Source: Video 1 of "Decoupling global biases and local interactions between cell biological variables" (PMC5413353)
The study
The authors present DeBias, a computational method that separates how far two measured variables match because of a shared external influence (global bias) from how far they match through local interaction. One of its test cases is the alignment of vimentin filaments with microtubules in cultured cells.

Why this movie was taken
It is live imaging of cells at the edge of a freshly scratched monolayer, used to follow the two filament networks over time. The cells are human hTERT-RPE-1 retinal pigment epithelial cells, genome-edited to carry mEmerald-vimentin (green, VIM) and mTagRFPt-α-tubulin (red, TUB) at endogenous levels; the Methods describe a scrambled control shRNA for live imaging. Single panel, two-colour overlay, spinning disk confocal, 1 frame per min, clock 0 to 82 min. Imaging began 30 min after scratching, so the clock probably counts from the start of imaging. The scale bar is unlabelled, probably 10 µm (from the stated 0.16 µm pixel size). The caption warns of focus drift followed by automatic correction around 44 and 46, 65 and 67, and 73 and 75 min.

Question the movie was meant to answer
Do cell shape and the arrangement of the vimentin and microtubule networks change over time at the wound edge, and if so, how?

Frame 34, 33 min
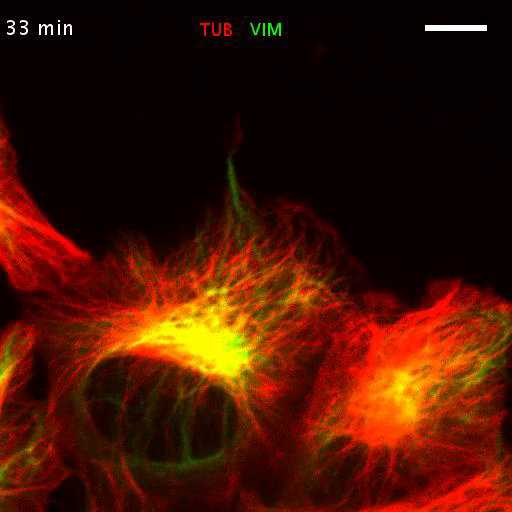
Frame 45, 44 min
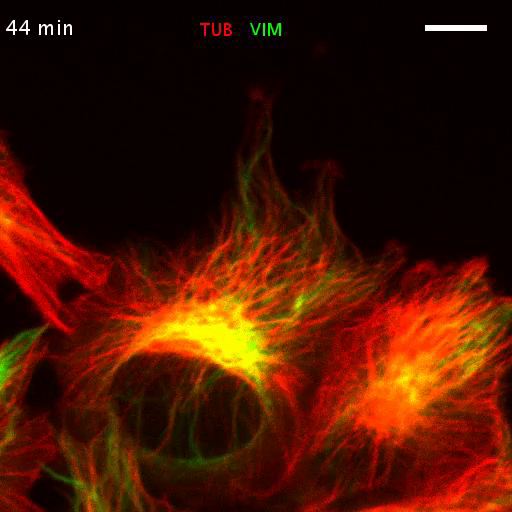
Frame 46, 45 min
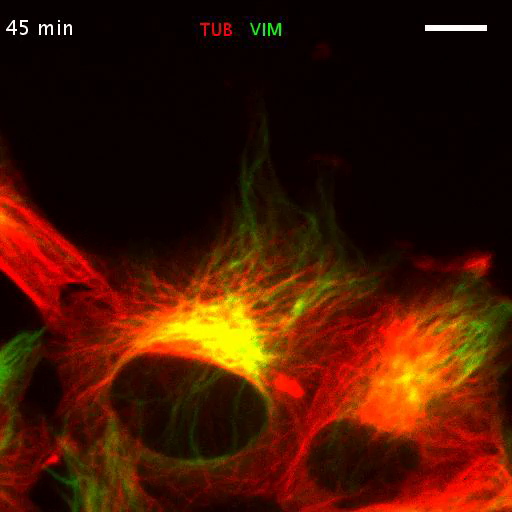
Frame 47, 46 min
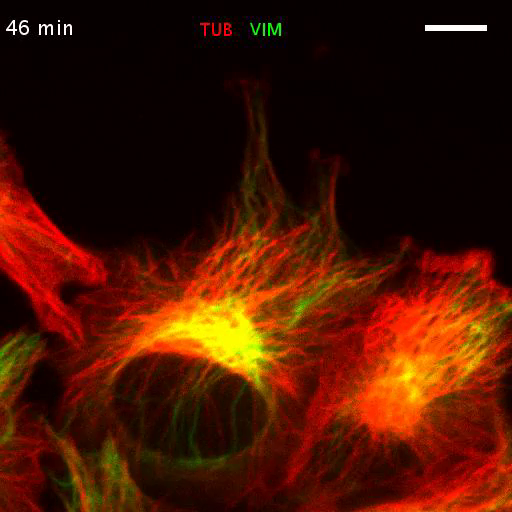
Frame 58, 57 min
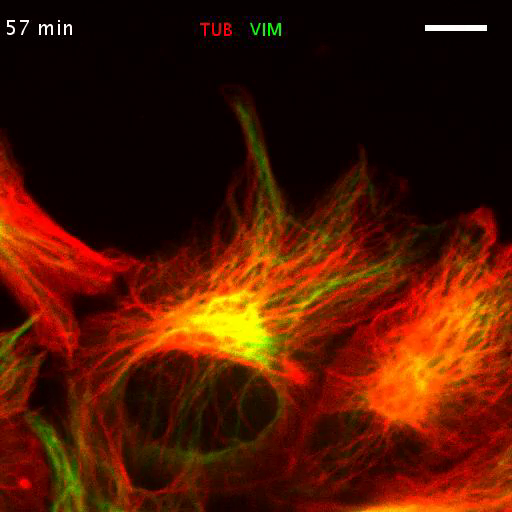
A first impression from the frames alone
The vimentin-to-tubulin balance in one protrusion appears to cycle with its mechanical state. Seen: the protrusion is wide and filled with microtubules at 21-22 min, then a thin vimentin-dominated strand at 28-37 min. Microtubules flank it again at 42-49 min. It becomes a thick vimentin strand at 53-60 min, and microtubules splay through it at 77-82 min. Vimentin therefore dominates twice, both times when the protrusion is narrow or stalled, and each vimentin-rich phase precedes renewed extension (39-44 min and from 62 min). Known from other work: vimentin turns over more slowly than microtubules. Inference: the ratio could report stall versus advance, or vimentin could preserve a stalled protrusion so that it can restart. Simple narrowing that concentrates vimentin is the main alternative. Two cycles in one cell is weak evidence.

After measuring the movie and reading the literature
Vimentin refills a protrusion tip while it stalls
In one protrusion of one migrating human cell, the share of vimentin relative to microtubules near the tip rose during both pauses that were filmed and fell as the tip advanced again or microtubules spread in, with no test of whether vimentin helps the restart.

First, what is missing: there is one cell, one movie, no depletion, no actin, no height or volume measure. The cause of the pattern and any function are untested.

The first reader saw the vimentin-to-tubulin balance of one wound-directed protrusion rise and fall twice. That is in the pixels: 2 of 2 pauses have a maximum, whether the window is fixed (0.14, 0.68, 0.30, 0.57, 0.35) or follows the tip (0.17, 0.61, 0.25, 0.84, 0.29). Green offsets of up to 10 levels keep both peaks. Focus drift can double the ratio in a single frame; those frames were excluded and the phases last many minutes.

The two peaks are not alike. In the first, vimentin enters a spike that is already there and microtubules briefly thin out. In the second, microtubules stay and vimentin more than doubles, then gathers into a knot that moves rearward at about 0.4 um/min (images). Whether vimentin 'cycles' depends on viewpoint: at a fixed place it mostly builds up, helped late by the cell body moving forward, while near the moving tip it falls and refills.

The simplest reading is that vimentin catches up with an advanced edge during a pause. It is well seen in the 38-48 min step, where microtubule signal leads vimentin by several minutes at moderate thresholds. It is not general: the lag ranges from 1 to 7 min with threshold, and in the first step vimentin reached y=150 before the denser microtubule signal. Around the edge of this one cell, a low vimentin share follows fast advance in 15 of 16 overlapping sectors, 14 of 16 after detrending, beyond any circular shift. The second protrusion starts low too (about 0.08), but its ratio climbs steadily with time.

Narrowing contributes but does not account for the first peak, since summed vimentin rises about fourfold while summed tubulin is flat.

The restart idea has mixed evidence. This strand (rho 0.82 at +9 min) and detrended sectors (13 of 16 positive at +6 min, mean 0.18) favour it weakly; raw sectors do not, and two alternating pauses would give such a lag anyway.

The source paper reports only alignment indices and three stills for this cell. A review that I opened already describes microtubules preceding slower vimentin, rearward push and templating. What is left is a detailed single example of a known kind.

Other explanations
1. Narrowing or bundling concentrates vimentin: contributes, about 15% as main cause. For: ratio falls with width (rho -0.69, 24-64 min). Against: over 20-44 min width follows tubulin (0.88), not vimentin (0.15), and summed vimentin rises about fourfold with tubulin flat. Width is partly defined by red, and bundling can lift dim vimentin above the clipped floor. In the second protrusion ratio and width are unrelated (rho 0.25).
2. Focus/height: about 10%. Drift alone moves the y=150-190 ratio from 0.44 to 0.99 (45 min) or to 0.12 (66 min), so a lifting strand could deepen the 32-33 min tubulin trough; but the phases last 8-12 min.
3. Vimentin preserves the stalled protrusion for restart: about 10%, mixed evidence. For: in this strand rho 0.82 with speed 9 min later, and after detrending 13 of 16 sectors are positive at +6 min (mean 0.18; no shift equals it). Against: raw sectors are near zero or negative there (-0.11); two alternating pauses give a positive lag automatically, and detrending can produce sign-alternating lags. The second protrusion is ambiguous: its upward spike shortened after 55 min while the arm swung right and kept advancing.
4. Bleaching/gain: under 3%; whole-field G/R changes slowly after 5 min.

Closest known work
Nearest opened: PMC9389290 (review, passages). It says microtubules and then intermediate filaments reach adhesions, IFs extend forward along microtubules and are pushed back by actin flow, and, citing Gan 2016, that microtubules grow and shrink in 3-5 min and vimentin in over 10 min, with vimentin a proposed template. Same: slow vimentin following fast microtubules, rearward motion. Left as new: only a per-minute record of the ratio through two pauses of one protrusion.
PMC12989643 (opened): two-way vimentin transport on microtubules and templating; no ratio through stalls in the passages read.
PMC6755999 (opened): vimentin loosens or disassembles where lamellipodia form; no tubulin ratio.
PMC5055390 (Gan 2016, same cell line) and PMC3078081 (Helfand 2011): tried, not readable, so they may already show this.

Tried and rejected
Withdrawn from my first draft: (a) 'vimentin never leaves', true only in the fixed window, false in the tip-tied one; (b) 'microtubules first in every step, 2-6 min', threshold-dependent and unclear in step 1; (c) 'the second protrusion retracted and did not restart', since it swung right and advanced as an arm; (d) that no sector evidence favours restart.
Rejected: microtubule loss as cause of peak 2; narrowing as sole cause of peak 1. Not significant: strand ratio against speed at zero lag, rho -0.41, shift p 0.55. The +9 min lag was the best of those scanned. Tip position after about 66 min is masked by labels.

